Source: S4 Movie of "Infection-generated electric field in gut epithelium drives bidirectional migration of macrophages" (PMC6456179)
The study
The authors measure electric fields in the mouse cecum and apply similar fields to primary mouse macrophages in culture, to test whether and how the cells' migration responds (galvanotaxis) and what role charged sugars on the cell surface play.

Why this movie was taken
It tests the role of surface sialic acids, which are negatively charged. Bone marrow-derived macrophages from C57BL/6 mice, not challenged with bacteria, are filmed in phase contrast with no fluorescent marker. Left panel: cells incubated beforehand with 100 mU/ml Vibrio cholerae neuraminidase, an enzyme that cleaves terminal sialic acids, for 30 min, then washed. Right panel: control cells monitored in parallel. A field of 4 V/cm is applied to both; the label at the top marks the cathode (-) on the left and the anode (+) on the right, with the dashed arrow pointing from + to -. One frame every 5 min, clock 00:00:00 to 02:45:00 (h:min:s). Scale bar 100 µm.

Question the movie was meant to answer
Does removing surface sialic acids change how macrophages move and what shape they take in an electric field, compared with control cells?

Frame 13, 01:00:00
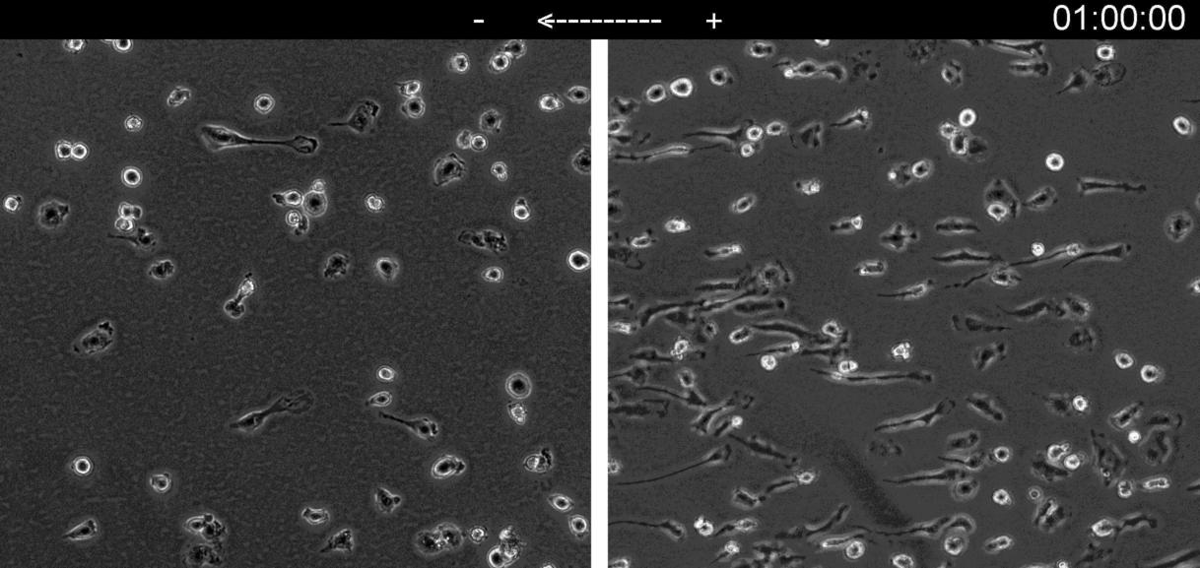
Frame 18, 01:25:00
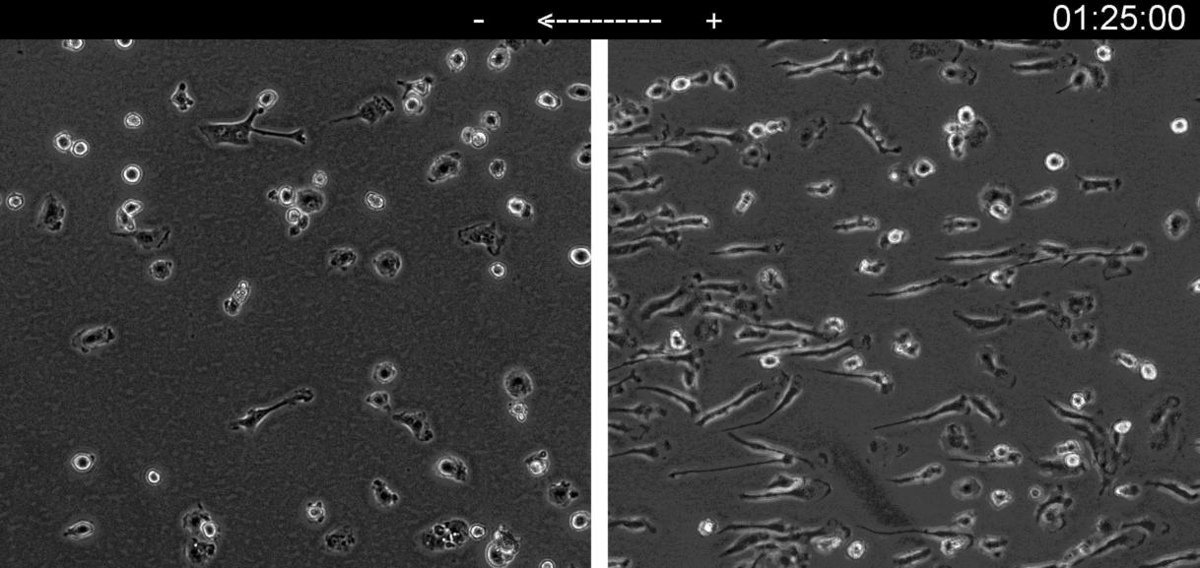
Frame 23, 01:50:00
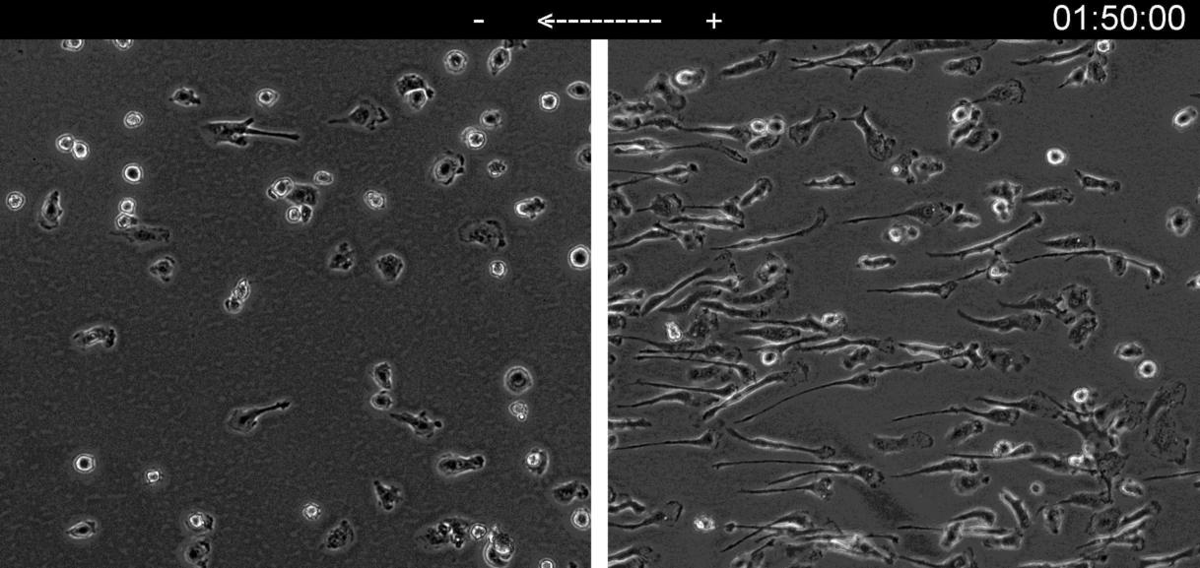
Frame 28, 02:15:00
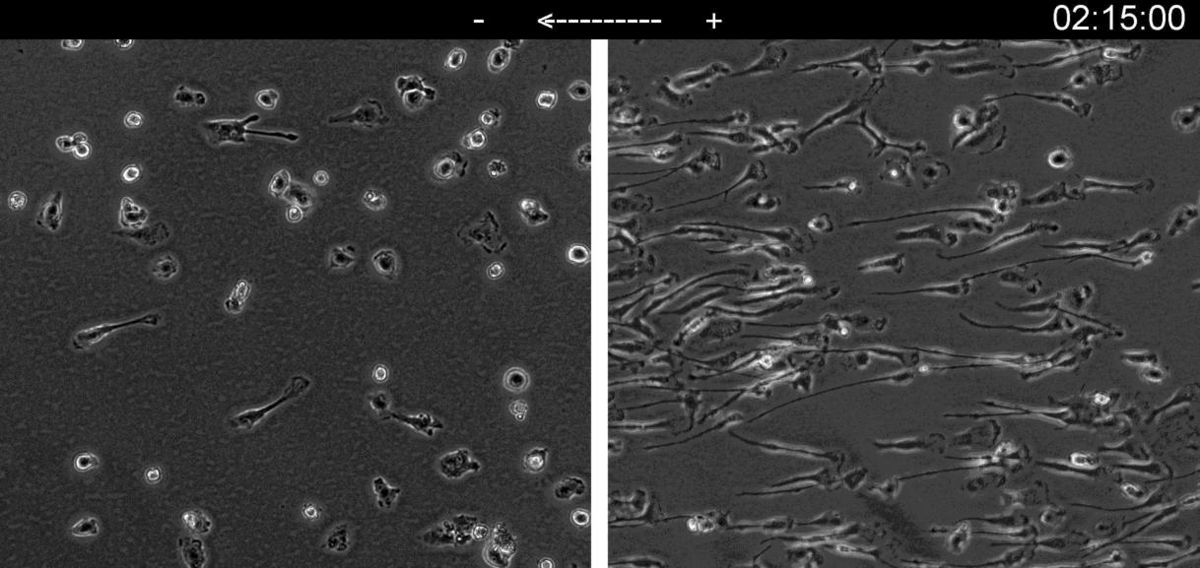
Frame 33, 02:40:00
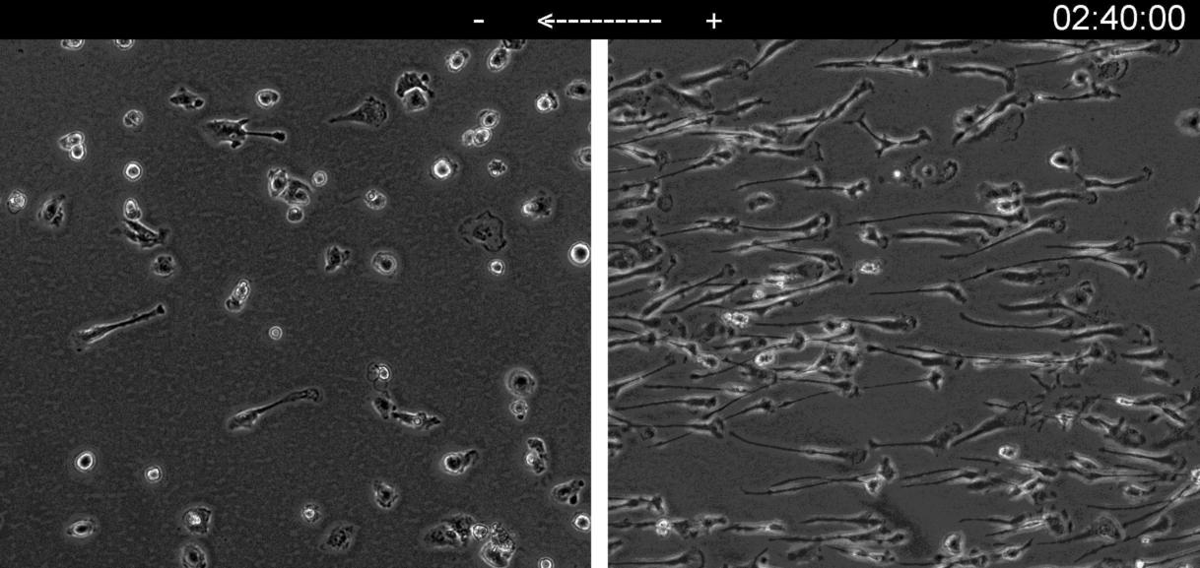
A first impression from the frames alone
Desialylated responders still point to the anode: the response weakens but does not reverse. Seen: the few treated cells that elongate clearly put their broader end toward the anode, and no treated cell builds a lasting cathodal front. Inference: if surface charge alone set the sign of the response, strong charge loss might randomise or reverse it. A rare response of unchanged sign suggests that sialic acid sets the gain or threshold, that some sialic acid remains, or that a second sensor exists.

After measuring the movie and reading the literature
Sugar-stripped macrophages still reach weakly toward the anode
Macrophages treated with a sialic-acid-cutting enzyme mostly stay in place in an electric field, but in this one filmed field 27 of 39 protruded more often toward the positive side and 5 toward the negative side; the paper already says that direction is not reversed overall.

Several needed tests do not exist in this material: no field-off period, no field reversal, one treated field, and no sialic acid stain on the tracked cells. Cause is therefore untested.

Control macrophages stretch along the field and move to the anode, body near the front and tail behind. Most neuraminidase-treated cells stay round and in place. The reader proposed that the few responders still point to the anode, broad end first, and that the response weakens without reversing.

The direction holds; the shape does not. In all three named cells the broad body stays at the cathodal end while a thin process reaches to the anode, with only 35-42% of cell area in the anodal half.

The lean is wider than these cells. Over frames 10-34, 27 of 39 treated cells spend more time protruding to the anode, 5 to the cathode and 7 neither; vertically the split is 11 against 14. In a single frame about 17% are anodal and 4% cathodal. Among 27 cells unpolarised in the last frame, 16 had leaned anodal earlier, 4 cathodal and 7 neither (p=0.012). Requiring three unpolarised frames gives 11 against 3 of 21, which is not significant.

Some results went the other way. A first, looser segmentation found no lean, though it also missed the control response. The lower cell briefly spreads a faint cathodal sheet. The lean is already present in frames 2-8, so it cannot be tied to field onset. The low-pH movie, the nearest comparison, gave no significant lean, although some cells look alike. Tracking gave no useful treated-control contrast.

The movie has repeated images: treated frames 1, 9 and 24; treated 4 and 7; control 1 and 2. They do not create the lean, but the treated panel has no true first frame.

The main claim is published. The paper says neuraminidase impairs galvanotaxis 'without reversing the overall directionality', and Fig 5G shows about 17% anodal, 71% unpolarised and 12% cathodal. Unresponsive cells were left out of directedness by speed.

The enzyme about halves MAL-2 signal and leaves surface potential negative; other lectins hardly change. A weaker response of the same sign is what a surface-charge model predicts, and no second sensor is required. Impaired motility with sensing intact remains a good rival; direction and speed are separable in Dictyostelium.

What is left is modest: a possible hidden anodal lean in cells that look unresponsive, seen in one field.

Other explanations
1. Sensing intact, motility or adhesion impaired: about 25%; may act together with the best explanation. For: cells stay round, and the 3 named cells extend without bringing the body. Against: protrusion itself is rarer too; no field-off motility was filmed, so untested.
2. A few uncleaved cells carry all of it: about 8%. For: overlapping flow histograms (Fig 5B). Against: 28/36 without the named cells; still 16 v 4 among end-unpolarised cells, though 11 v 3 (p=0.057) under the stricter definition.
3. A second sensor independent of sialic acid: about 5%. For: unchanged sign. Against: not needed while charge stays negative; nothing here tests it.
4. Artefact or pre-existing lean (shading, drift, repeated frames, shape before the field): about 7%. For: no pre-field frames, lean already present in frames 2-8, repeated images, null in the first segmentation. Against: vertical null flat, both halves of the field agree, quietest third near zero (5/9), odd and even frames agree, repeated frame removed.

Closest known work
PMC6456179 (source, opened) is the nearest: same cells, enzyme and field, and non-reversal is stated. Left as new: only the time-integrated anodal lean of cells that do not move, and the body staying at the cathodal end in 3 cells.
PMC11463530 (Galvanin preprint, passages opened): net charge of a probably glycosylated ectodomain drives anodal relocalization of a field sensor; sialic acid named as a charge source. Differs: neutrophils and others migrating to the cathode; no neuraminidase result in the passages read.
PMC6679393 (Dictyostelium, passages opened): direction and speed in a field separately controlled by RasG and G-beta. Same logic as rival 1; other organism, no surface-charge change.
PMC4603535 (Kir4.2): abstract only.
PMC5558272 (glial heparan sulfate), PMC3718648 (keratocyte membrane electrophoresis), PMC5970543 (boundary-layer viscosity): not available.
Finkelstein and colleagues on fibroblast surface charge and direction: a lead from memory, not found by search. An older neuraminidase precedent cannot be ruled out.

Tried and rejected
First segmentation was too loose and merged neighbours: treated 11/21 anodal, controls 6/14 and 9/15, no bias. It was replaced after that null because it also missed the obvious control response; the replacement detects controls 60/77 and holds under four other thresholds. Nearest-neighbour tracking cannot follow fast control cells. S5 excursions were underpowered. The earlier wording 'most' unpolarised cells is narrowed: 16/27, not significant under the three-frame rule. Body-position contrast with controls is modest in numbers (0.45-0.58 v 0.35-0.42) and rests on three treated cells.

